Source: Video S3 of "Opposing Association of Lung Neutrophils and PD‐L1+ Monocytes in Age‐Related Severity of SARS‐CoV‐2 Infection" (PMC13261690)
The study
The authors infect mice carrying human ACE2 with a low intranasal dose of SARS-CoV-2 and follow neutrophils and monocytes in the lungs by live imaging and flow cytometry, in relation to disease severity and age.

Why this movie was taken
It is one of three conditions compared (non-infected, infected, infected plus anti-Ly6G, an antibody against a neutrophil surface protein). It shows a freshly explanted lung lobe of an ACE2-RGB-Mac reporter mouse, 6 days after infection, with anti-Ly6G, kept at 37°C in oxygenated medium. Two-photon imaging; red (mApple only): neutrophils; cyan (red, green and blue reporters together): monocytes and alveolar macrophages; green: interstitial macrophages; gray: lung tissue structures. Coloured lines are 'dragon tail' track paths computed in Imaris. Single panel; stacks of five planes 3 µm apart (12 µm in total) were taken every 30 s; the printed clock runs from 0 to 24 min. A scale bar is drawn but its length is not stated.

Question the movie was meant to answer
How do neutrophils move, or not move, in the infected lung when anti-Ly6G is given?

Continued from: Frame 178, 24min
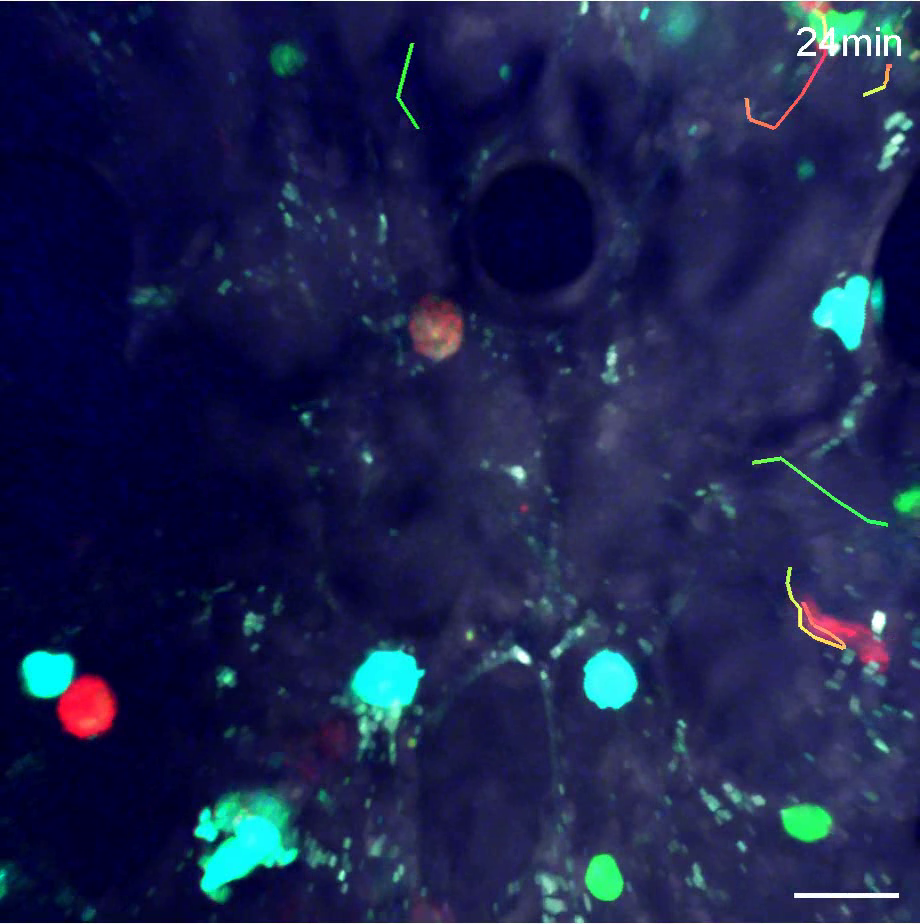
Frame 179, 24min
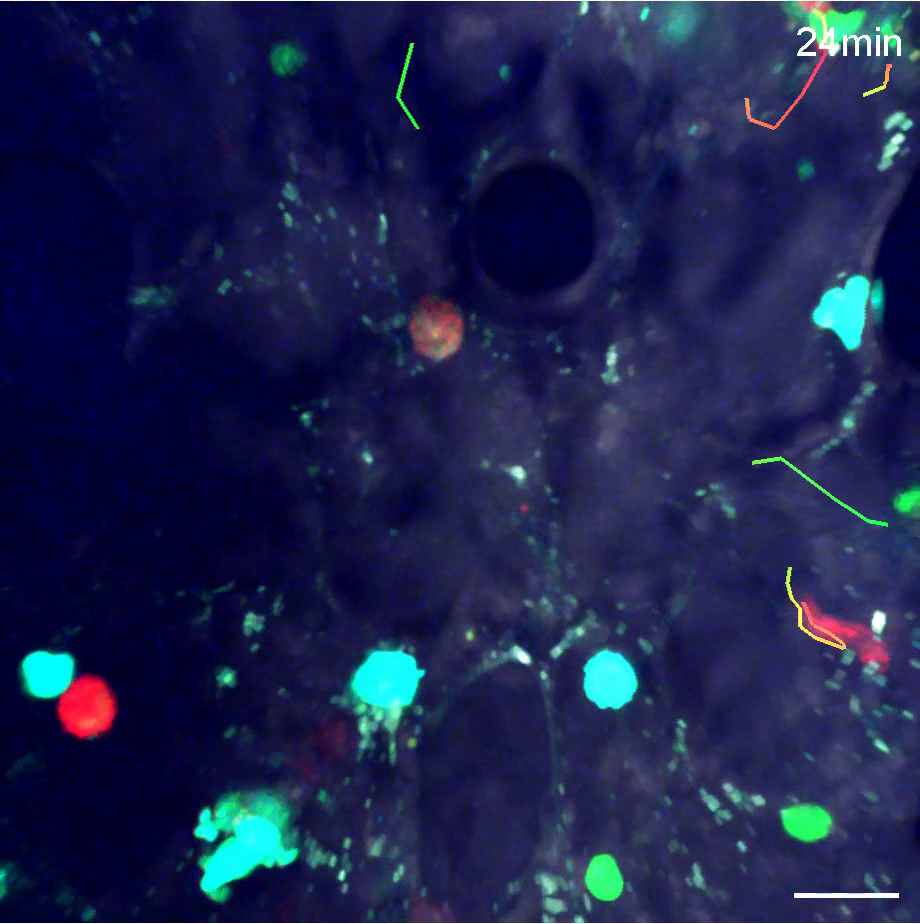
The system has not visibly changed. The two-lobed neutrophil right of centre, the one overlapping the upper-right interstitial macrophage and the paired rounded neutrophil all keep their outlines, and no track has lengthened. Because the tissue and even the most mobile cells are identical, this is almost certainly the last stack held on display, so it is not a late arrest under anti-Ly6G and adds nothing to neutrophil speed or resting time.

The held view does suggest why the rounded neutrophil never polarised. It and its triple-reporter partner lie in a dark region with little tissue signal, which may be an airspace. A neutrophil there would lack the close walls that probably guide the crawling cells, and its partner could be an alveolar macrophage. An inactive or dying neutrophil would look similar, so its immobility cannot be assigned to anti-Ly6G.

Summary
Neutrophils cross the lung by repeatedly pushing out a front and pulling in the rear, probably guided by capillaries or tissue gaps, while most resident macrophages keep their posts. Some neutrophils crawled within the first minute. By 3 min, one had left the upper-right interstitial macrophages along a bent path. From about 6 to 8 min, another rounded the lower interstitial macrophages, and two used nearly the same passage left of the central airspaces before diverging. A third took it at about 13 to 14.5 min. From 19 to 24 min, one right of centre advanced, then worked back and forth, and from 21.5 min another retraced the first neutrophil's bent path in reverse. Triple-reporter cells, probably monocytes, also squeezed through narrow spaces, notably at 1 to 3 min. Other neutrophils barely travelled: a dim one beside a round macrophage, a small one below the central airspaces, and a rounded one that only rolled around its triple-reporter partner. Many cells left the 12 µm depth, so disappearances do not show death or arrest.

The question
Neutrophils still present under anti-Ly6G move unevenly: some crawl quickly, stretching and turning over several cell widths, while others probe locally or stay round. This rules out complete immobilisation and complete depletion. The companion movies add a comparison. This field holds about 5 mApple-only objects per stack, against about 14 in the infected-only field and 20 in the non-infected one. Over 2 min, about half of them here left most of their former outline, against about a fifth in each companion. Infected-only tracks mostly end looping within a cell width or two; the non-infected field also has some long crawlers. So neutrophils look fewer and more mobile here than with infection alone, but this is one field each, signal brightness differs, and loss from the imaged depth counts as leaving. The cause is also open. In other work, neutrophils left after anti-Ly6G were newly made cells with little surface Ly6G (PMC7265525), so a younger population could explain the motility without any direct effect of the antibody on crawling.

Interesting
1. Neutrophils reuse routes. Three entered one passage between about 6 and 14.5 min, and the bent path at the upper-right interstitial macrophages was left by one neutrophil at 0 to 3 min and followed back by another at 21.5 to 24 min, within about a fifth of a cell width. Two-way use favours a capillary or gap over flow or a lasting one-way gradient. I am fairly confident of the reuse, less of its cause. Label vessels, compare path overlap with randomised tracks, and block chemokine receptors.

2. The rounded neutrophil rolled roughly 50° around its triple-reporter partner, mostly between 4 and 8.5 min, with a nearly constant distance between cell centres, then stayed to 24 min. This may be lasting adhesion, early clearance of a dying neutrophil, or chance confinement in an airspace. Both companion movies also contain round, static mApple-only cells, so it need not be an antibody effect. Use viability and annexin V dyes, airspace labelling and finer depth sampling.

3. Two small central dark spaces, probably airspaces, shrank and filled between about 5.5 and 9 min, the lower one first, while the larger upper one stayed dark. Local alveolar collapse or fluid filling could change cell routes, but the small neutrophil close by also faded as they filled, so a depth shift is at least as likely and my confidence is low. Image deeper stacks with an airspace dye and controlled inflation.

